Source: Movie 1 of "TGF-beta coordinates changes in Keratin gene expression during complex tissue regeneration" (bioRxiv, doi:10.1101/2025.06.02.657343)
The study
The authors examine signalling and keratin gene expression in zebrafish tails after excision and during normal finfold development, and measure the movement of skin epithelial cells in different regions of the tail.

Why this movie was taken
It is the development part of the cell-movement analysis, with no tail excision or drug described. A live, anaesthetised actb2:h2b-mCherry transgenic embryo, in which nuclei carry a red fluorescent reporter (shown here in grey), was imaged by light sheet microscopy. Three stacked panels show the same animal. A: maximum intensity projection, yellow arrows following two finfold epithelium nuclei. B: sections through the somites, an arrow marking one somite boundary position, used as the reference for movement. C: superficial sections of the trunk epithelium, arrows following two nuclei. A thin yellow line near the arrows in A is not explained. Recordings lasted 280 min; the related figure gives 24 hpf for its overview image. The 41 frames have no printed clock or scale bar, and the frame interval is not stated.

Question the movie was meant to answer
How do epithelial nuclei on the finfold and on the trunk move, if at all, relative to the underlying somites during tail development?

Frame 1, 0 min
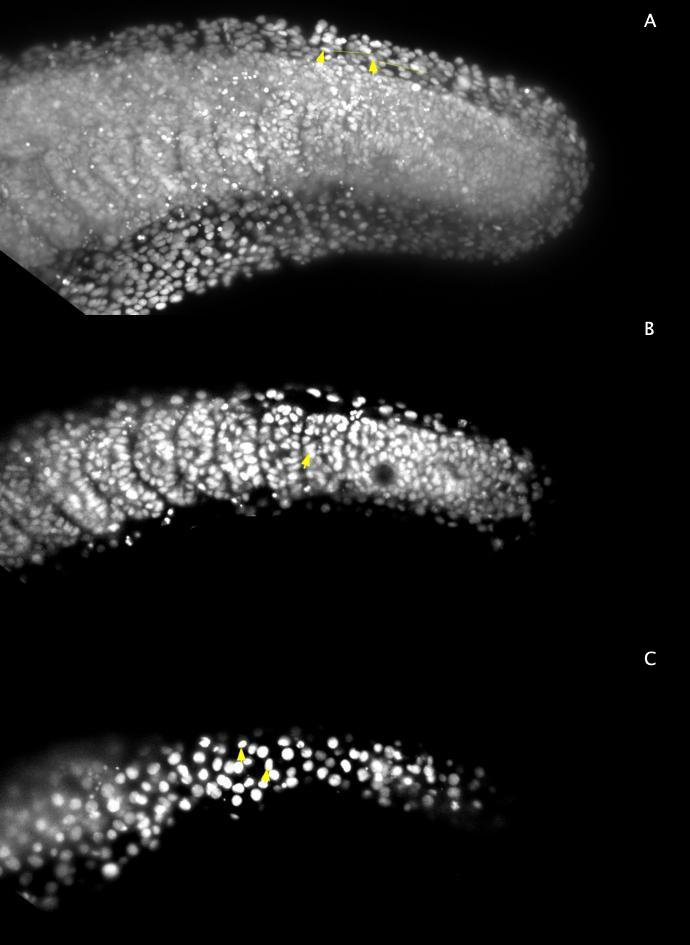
The tail of this zebrafish embryo, at roughly one day of development, is still elongating beneath a thin skin. At this stage the epidermis is known to have two layers, an outer periderm over basal keratinocytes. Along the midline it folds into the finfold, two apposed epithelial sheets that will support larval swimming. Beneath it, presomitic mesoderm is cut into somites from head to tail, and these become mainly muscle. H2B-mCherry sits in chromatin, so each nucleus reports a cell's position, but not its layer or its borders.

Axis growth and straightening carry every tissue along, so the test is whether skin cells keep pace with a somite boundary or slide over it, and whether finfold and trunk skin differ.

Segmentation appears unfinished: curved nucleus-poor clefts separate the somites toward the trunk, and one more cleft already lies a block tailward of the marked boundary. Beyond it sits a single round nucleus-poor gap, and from there to the tailbud the packed mesoderm shows no clear cleft. The finfold is still a low, nucleus-dense rim along the back and around the blunt tip, probably early in its outgrowth. Over the flank, trunk epithelial nuclei are large, round and well spaced, as expected of flattened, spread cells. The tracked finfold pair starts about one and six nuclear widths tailward of the boundary, and the trunk pair about four and six widths headward; one frame cannot yet show movement.

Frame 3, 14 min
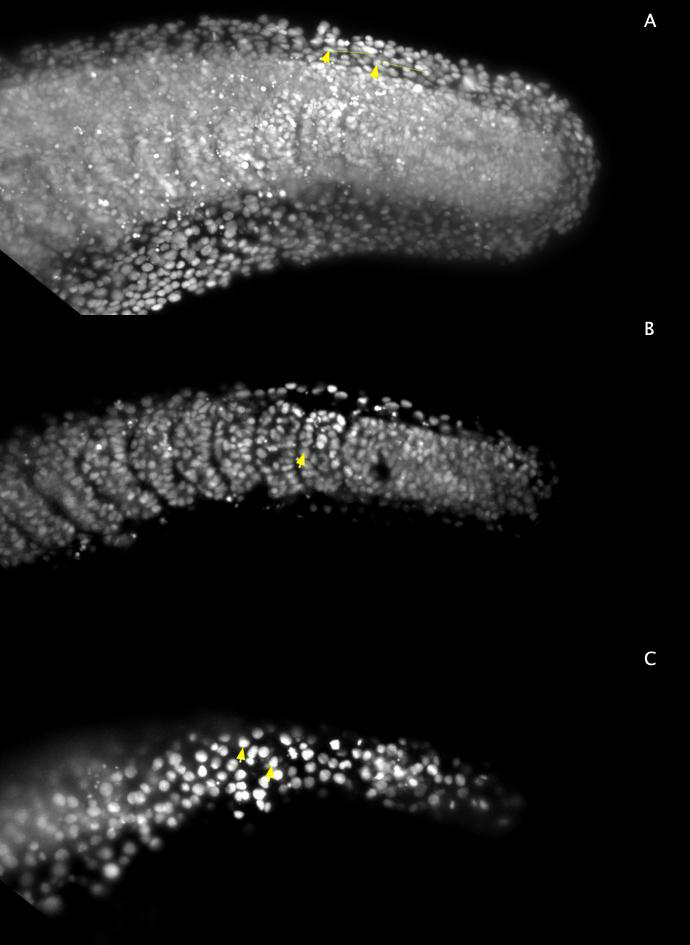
The tail is still elongating, and the finfold epithelium may be starting to slide tailward over the mesoderm. As the blunt tip advances, the headward tracked finfold nucleus shifts about half a nuclear width tailward and its partner much less, while the marked somite boundary drifts about half a width headward, opening a gap of nearly one width. The trunk pair barely moves: one nucleus stays put and the other edges tailward. Measured against the boundary, though, the trunk pair gains almost as much as the finfold, because most of the change is the boundary's own drift. These shifts are close to the precision of the tracking, and bending of the axis could contribute, so a finfold-trunk difference is only a hint.

In the mesoderm, the cleft one block tailward of the marked boundary becomes somewhat sharper, bounding a somite with nuclei ranged along its edges. Boundary cells probably epithelialise and separate here, as in other zebrafish somites, but the section is also dimmer and less saturated than before, which by itself makes a dark cleft easier to see.

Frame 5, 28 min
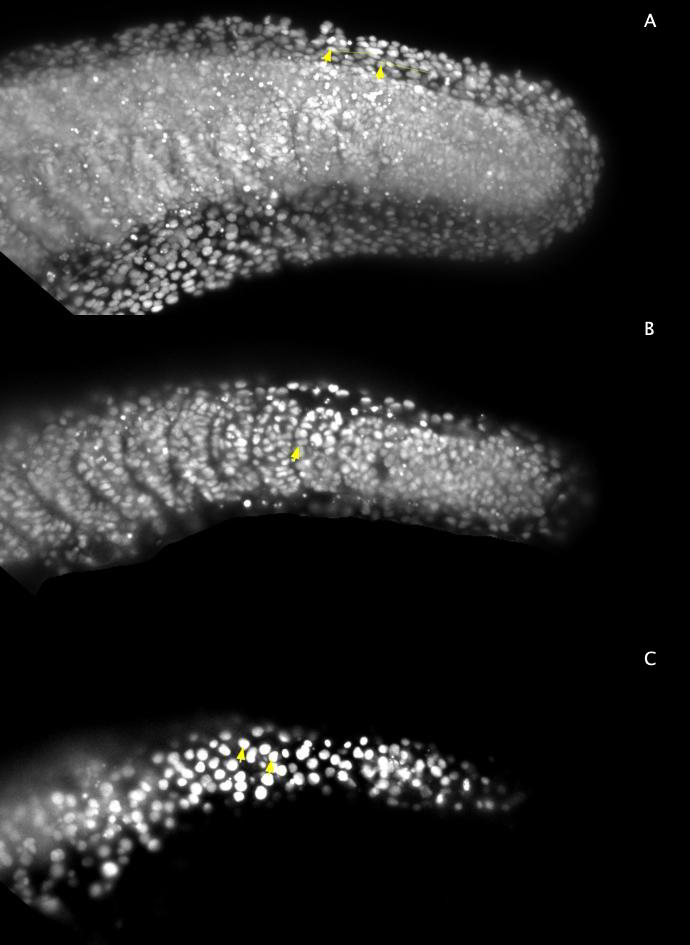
The finfold epithelium continues to gain slowly on the mesoderm as the tail lengthens. The tailward tracked finfold nucleus moves about half a nuclear width further toward the tip, while its partner hardly advances; the marked somite boundary again shifts headward, so both end up farther tailward relative to it. The trunk nuclei show almost no tailward travel, one only edging dorsally. Measured against the boundary, however, they too gain about half a nuclear width, so the finfold-trunk difference is smaller than a fixed viewpoint suggests and still unproven.

Part of that boundary shift may be optical: the somite section now passes through a different depth, and these curved clefts change position with depth. The cleft tailward of the marked boundary is fainter again, so its earlier sharpening is better explained by section depth than by boundary formation. Sliding of skin over a loosely attached mesoderm remains possible, as does uneven stretching of the elongating axis.

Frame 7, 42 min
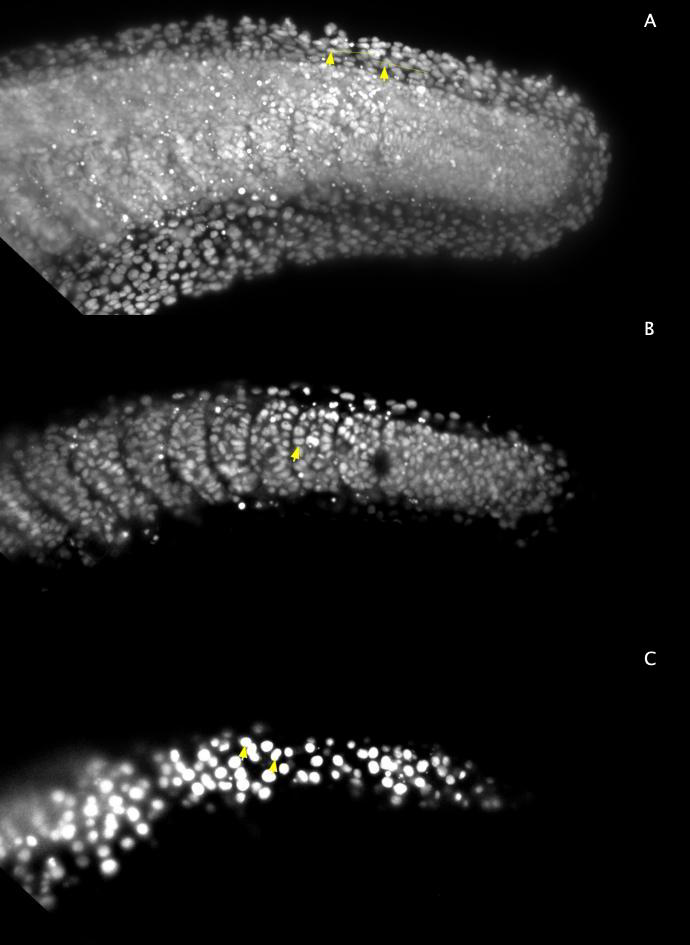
The tail keeps lengthening mainly at its far end: the tip advances by nearly one nuclear width, while the marked somite boundary and its neighbours barely move. Against that steadier reference, the finfold nuclei gain roughly a quarter to half a nuclear width tailward, and the trunk nuclei gain about as much. This interval therefore gives no finfold-trunk difference; both skin regions may be creeping over the mesoderm or being drawn along by the growing tip, though shifts this small remain near tracking precision.

In the mesoderm, clefts now stand out one and two blocks tailward of the marked boundary. The farther one runs through the round nucleus-poor gap, which has been present since the start but until now had no clear line leading from it. Beyond it, the mesoderm still looks unsegmented. Because this cleft also shows in the projection, a newly forming boundary is plausible, but the section plane has changed again, so its timing is uncertain. The sparser skin nuclei tailward in the superficial section probably reflect that plane change too, not cell loss.

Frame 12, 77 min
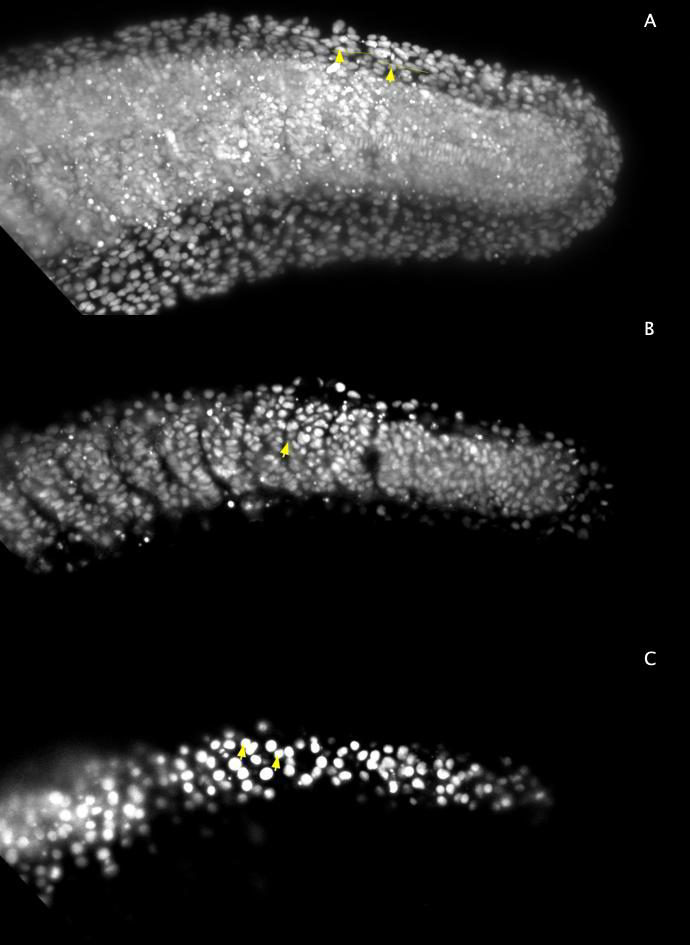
The skin is now pulling away from the mesoderm more clearly: the finfold nuclei move about three-quarters of a nuclear width tailward while the somite boundary drifts about one width headward. Relative to the boundary, the finfold gains nearly two widths and the trunk just over one, so both regions slide, with a modest finfold lead. The trunk pair itself barely moves, so most of its gain comes from mesoderm moving beneath it.

That headward shift is probably real tissue movement. The nucleus-poor gap and a bright spot beneath the somites shift in the same direction, and the spot does so in the projection too, so section depth, which I suggested at 28 min, cannot explain it alone. Axis straightening or uneven elongation could contribute, as the tip advances about one width.

The gap is now part of a cleft that spans the mesoderm from back to belly, but no clear cleft appears beyond it. Skin nuclei reappear near the tip in the superficial section, supporting a plane change rather than cell loss. The skin there is also proliferating: one nucleus is a bright condensed bar at 56 min and two separate bodies at 63 min, as expected of a cell passing from metaphase to anaphase.

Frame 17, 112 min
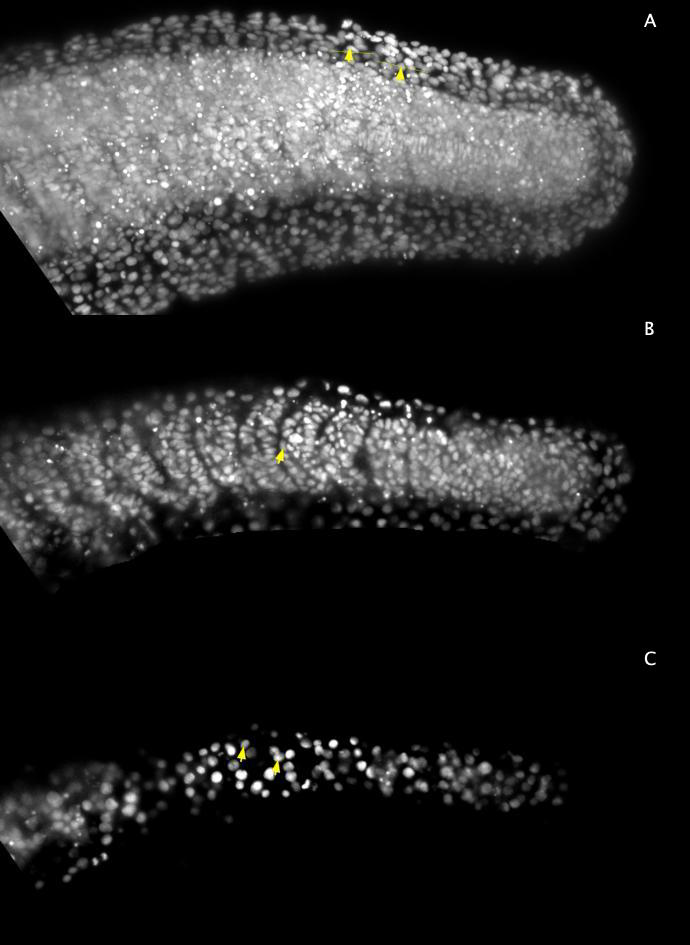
The finfold epithelium is now outpacing the trunk skin. The tracked finfold nuclei travel nearly one nuclear width tailward, steadily and about three-quarters as far as the tip, while the trunk nuclei make no visible tailward progress. The somite boundary moves about half a width headward, mostly early on. Relative to it, the finfold gains roughly one and a third widths and the trunk about half, making this the clearest regional difference so far. Finfold cells are probably drawn along with the lengthening tail or migrating over the mesoderm; nuclear tracks cannot separate these. The trunk value is less secure, because the superficial section abruptly shows dimmer and partly different nuclei, suggesting a plane change.

In the mesoderm, the next boundary appears. A line one block beyond the nucleus-poor gap is faint at 84 min and stays in place, sharpening, through to 112 min, although section depth changes meanwhile; this fits continued head-to-tail segmentation.

The skin tailward of the trunk pair again shows a division: a round nucleus at 98 min is a condensed plate at 105 min and two bodies by 112 min, so new cells are being added while the sheet slides.

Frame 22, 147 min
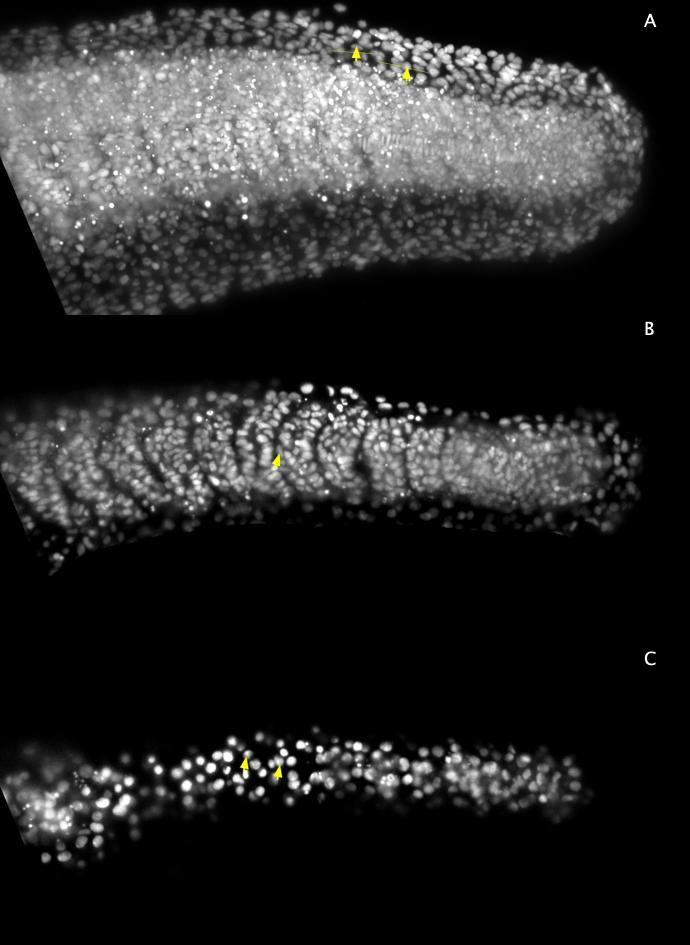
The finfold epithelium keeps sliding tailward over the mesoderm, but its lead over the trunk skin narrows. The tracked finfold nuclei gain a little over half a nuclear width while the tip advances about one; the somite boundary drifts under half a width headward, mostly early. Relative to it, the finfold gains about one width and the trunk about two-thirds. The strong regional difference at 112 min is therefore not sustained at that size. The trunk shift is insecure: it comes mainly as a small jump around 133 min, when the changing cropped edge suggests the images were rotated to follow a straightening or tilting axis.

Segmentation probably continues: the cleft suspected one block beyond the nucleus-poor gap is now distinct, and a fainter one lies beyond it, leaving a shorter unsegmented stretch before the tailbud. Their order from head to tail fits sequential somite formation, although clefts also sharpen in older trunk somites, so better sectioning or focus contributes.

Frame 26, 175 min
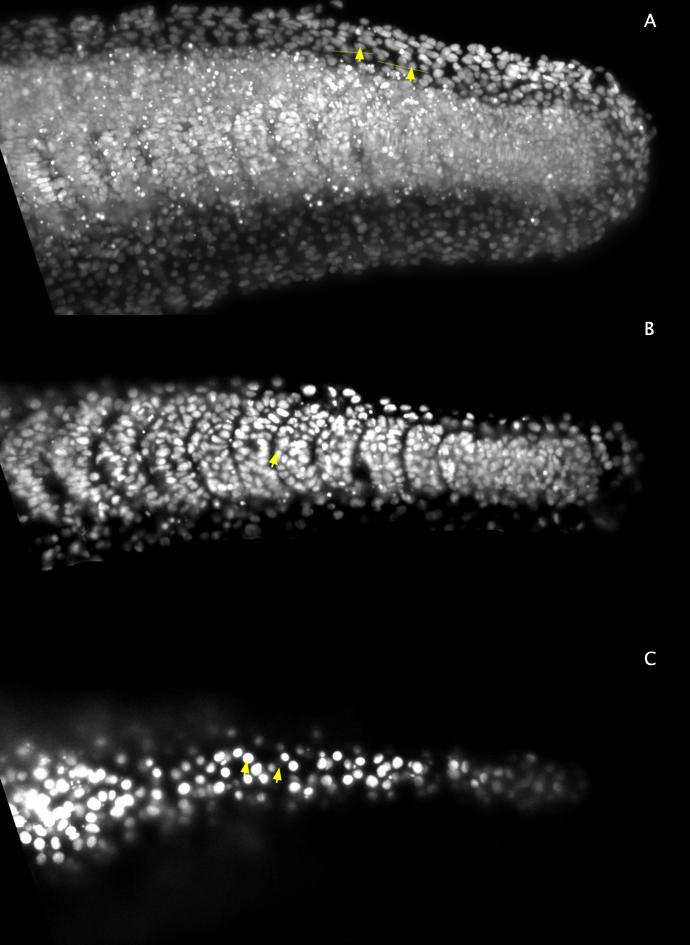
The finfold epithelium keeps creeping tailward over the mesoderm, more slowly than at 112 min. Its tracked nuclei advance a little under half a nuclear width while the tip gains most of one; the somite boundary drifts about a third headward. Relative to that boundary, the finfold gains roughly two-thirds of a width. The trunk nuclei gain about a third, entirely because the mesoderm shifts beneath them: they and their untracked neighbours hold their place along the axis and settle slightly ventrally. That shared ventral shift probably reflects axis straightening or image rotation, since the cropped edge turns further. A small finfold lead is again consistent with skin being drawn toward the growing tip, but the interval alone is near tracking precision.

In the mesoderm, the faint farthest cleft is now a distinct boundary, supporting continued head-to-tail segmentation, although brighter nuclei help reveal it; no clear cleft lies beyond. Tail skin nuclei dim in the superficial section as those toward the trunk brighten, so the section has probably tilted; this is not evidence of cell loss.

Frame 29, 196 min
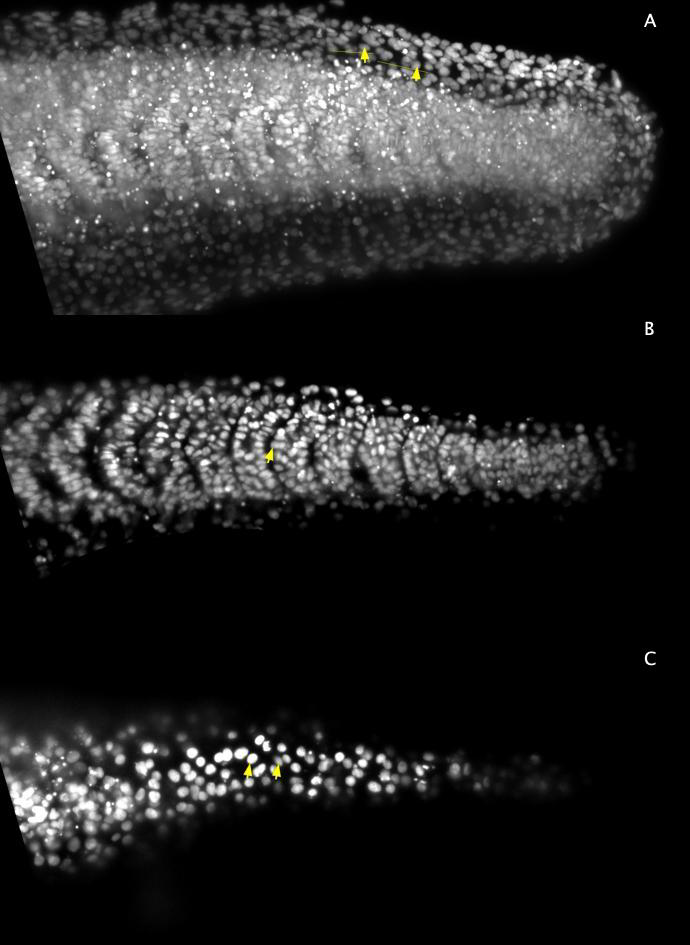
The finfold epithelium keeps sliding tailward over the mesoderm and again gains slightly more than the trunk skin. Its tracked nuclei advance about half a nuclear width, roughly matching the tip, while the marked somite boundary moves just under half a width headward, mostly early. Relative to that boundary, the finfold gains nearly one width and the trunk about half. The trunk nuclei draw slightly together, one edging tailward and the other holding or slipping headward, so the gain there still comes mainly from mesoderm shifting beneath them. The clefts tailward of the marked boundary, including the one through the nucleus-poor gap, barely move; uneven stretching or the changed section depth could explain that.

Segmentation continues. A new cleft shows one block beyond the previous farthest one, faint at 182 min and clear at 189-196 min, separating a block of larger-looking nuclei from the finer-grained unsegmented mesoderm. The plane is changing, but the older clefts keep about the same clarity, so the addition is probably real.

Two trunk-skin nuclei near the tracked pair are condensed and irregular at 196 min. One of them was large, round and dim at 189 min, so entry into mitosis is likelier than overlap; a dying cell cannot be excluded from one frame.

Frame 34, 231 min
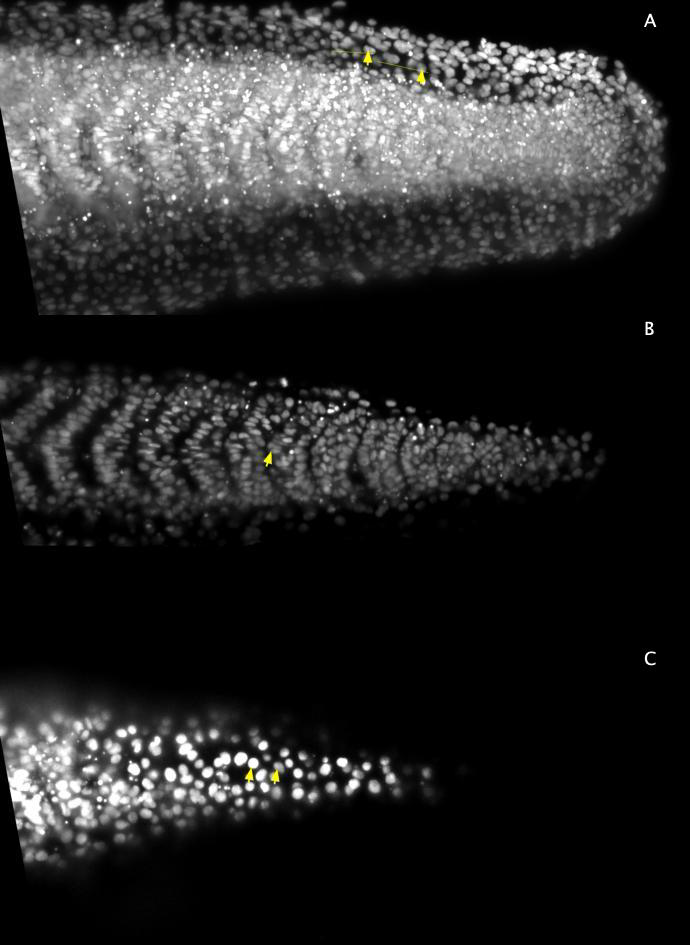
Cells divide within the trunk skin while it slides over the mesoderm. The irregular nucleus beside the tracked pair separates into two parallel plates at 203 min; a second, slightly tailward, is a bar at 203 min and two bodies at 210 min, parted by more than a nuclear width across the tail axis. Small round nuclei follow, so these were mitoses, not dying or overlapping cells.

The finfold epithelium keeps moving tailward, and its lead over the trunk skin persists. Its tracked nuclei advance just under half a nuclear width while the tip gains about one; the marked somite boundary slips slightly headward. Relative to it, the finfold gains about half a width or a little more, whereas the trunk pair, drawing slightly closer together, gains little. All the tracked points also settle ventrally as the cropped edge turns, so this shared shift is probably axis straightening or image rotation.

Somites toward the trunk now show clearer headward-pointing chevrons, and some nuclei lie elongated along the axis. This fits muscle precursors lengthening into fibres, as in other zebrafish embryos, but the altered section could also reveal it. The boundary that appeared by 196 min persists, and no further one is clear. Tail skin nuclei fade from the superficial section while the projected finfold stays populated, indicating tilt, not cell loss.

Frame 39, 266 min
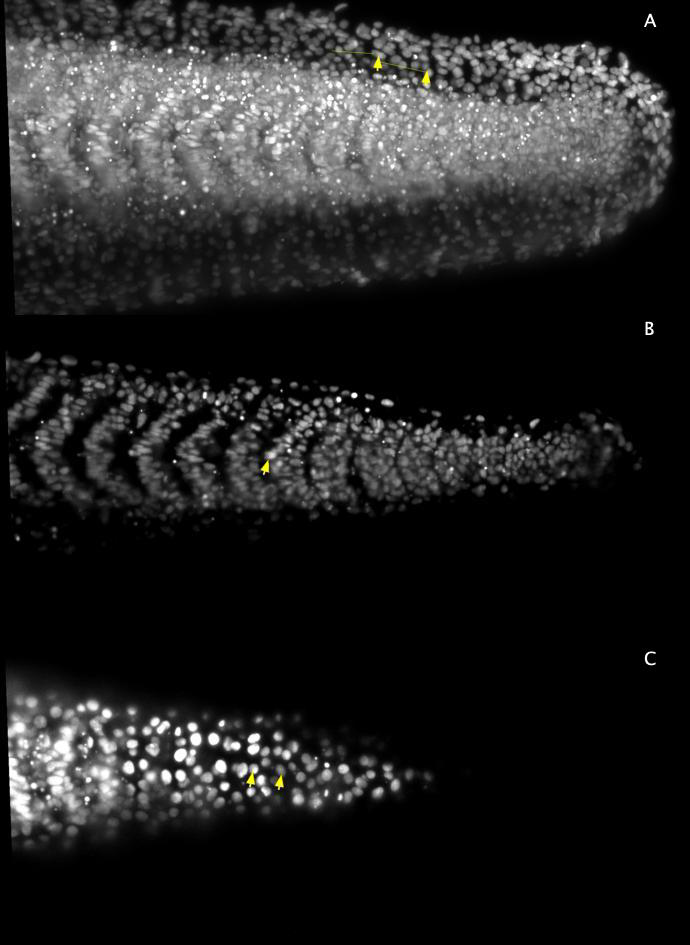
The finfold epithelium again moves tailward over the mesoderm faster than the trunk skin. The headward finfold nucleus advances nearly one nuclear width, mostly as a step around 245-252 min, and its partner about half. The somite boundary slips roughly a quarter width headward, so the finfold gains about one width relative to it and the trunk pair about half. The partner stays still during that step and neighbouring nuclei shift only slightly, so image rotation cannot account for it; imprecise marking or a small local rearrangement is likelier. The shared ventral shift still fits rotation.

The thin lines beside the finfold nuclei are not trails growing behind them: they lay across the finfold, ahead of both nuclei, from the first frame, and the nuclei have now nearly reached their tailward ends. They probably mark the whole path in advance. The steady gain favours skin being drawn along with the lengthening tail or migrating over the mesoderm; tracks cannot tell which.

Another trunk-skin nucleus condenses at 245 min and is a thin plate at 252 min, probably one more division.

Chevron shape is now clear as far tailward as the marked somite, consistent with continuing myotome maturation, though a better-placed section may contribute. A possible further gap shows near the tapering end of the section at 252-259 min, but grazing of the tissue edge explains it as well; the section's sudden reach toward the tip at 266 min reflects its changed plane, not growth.

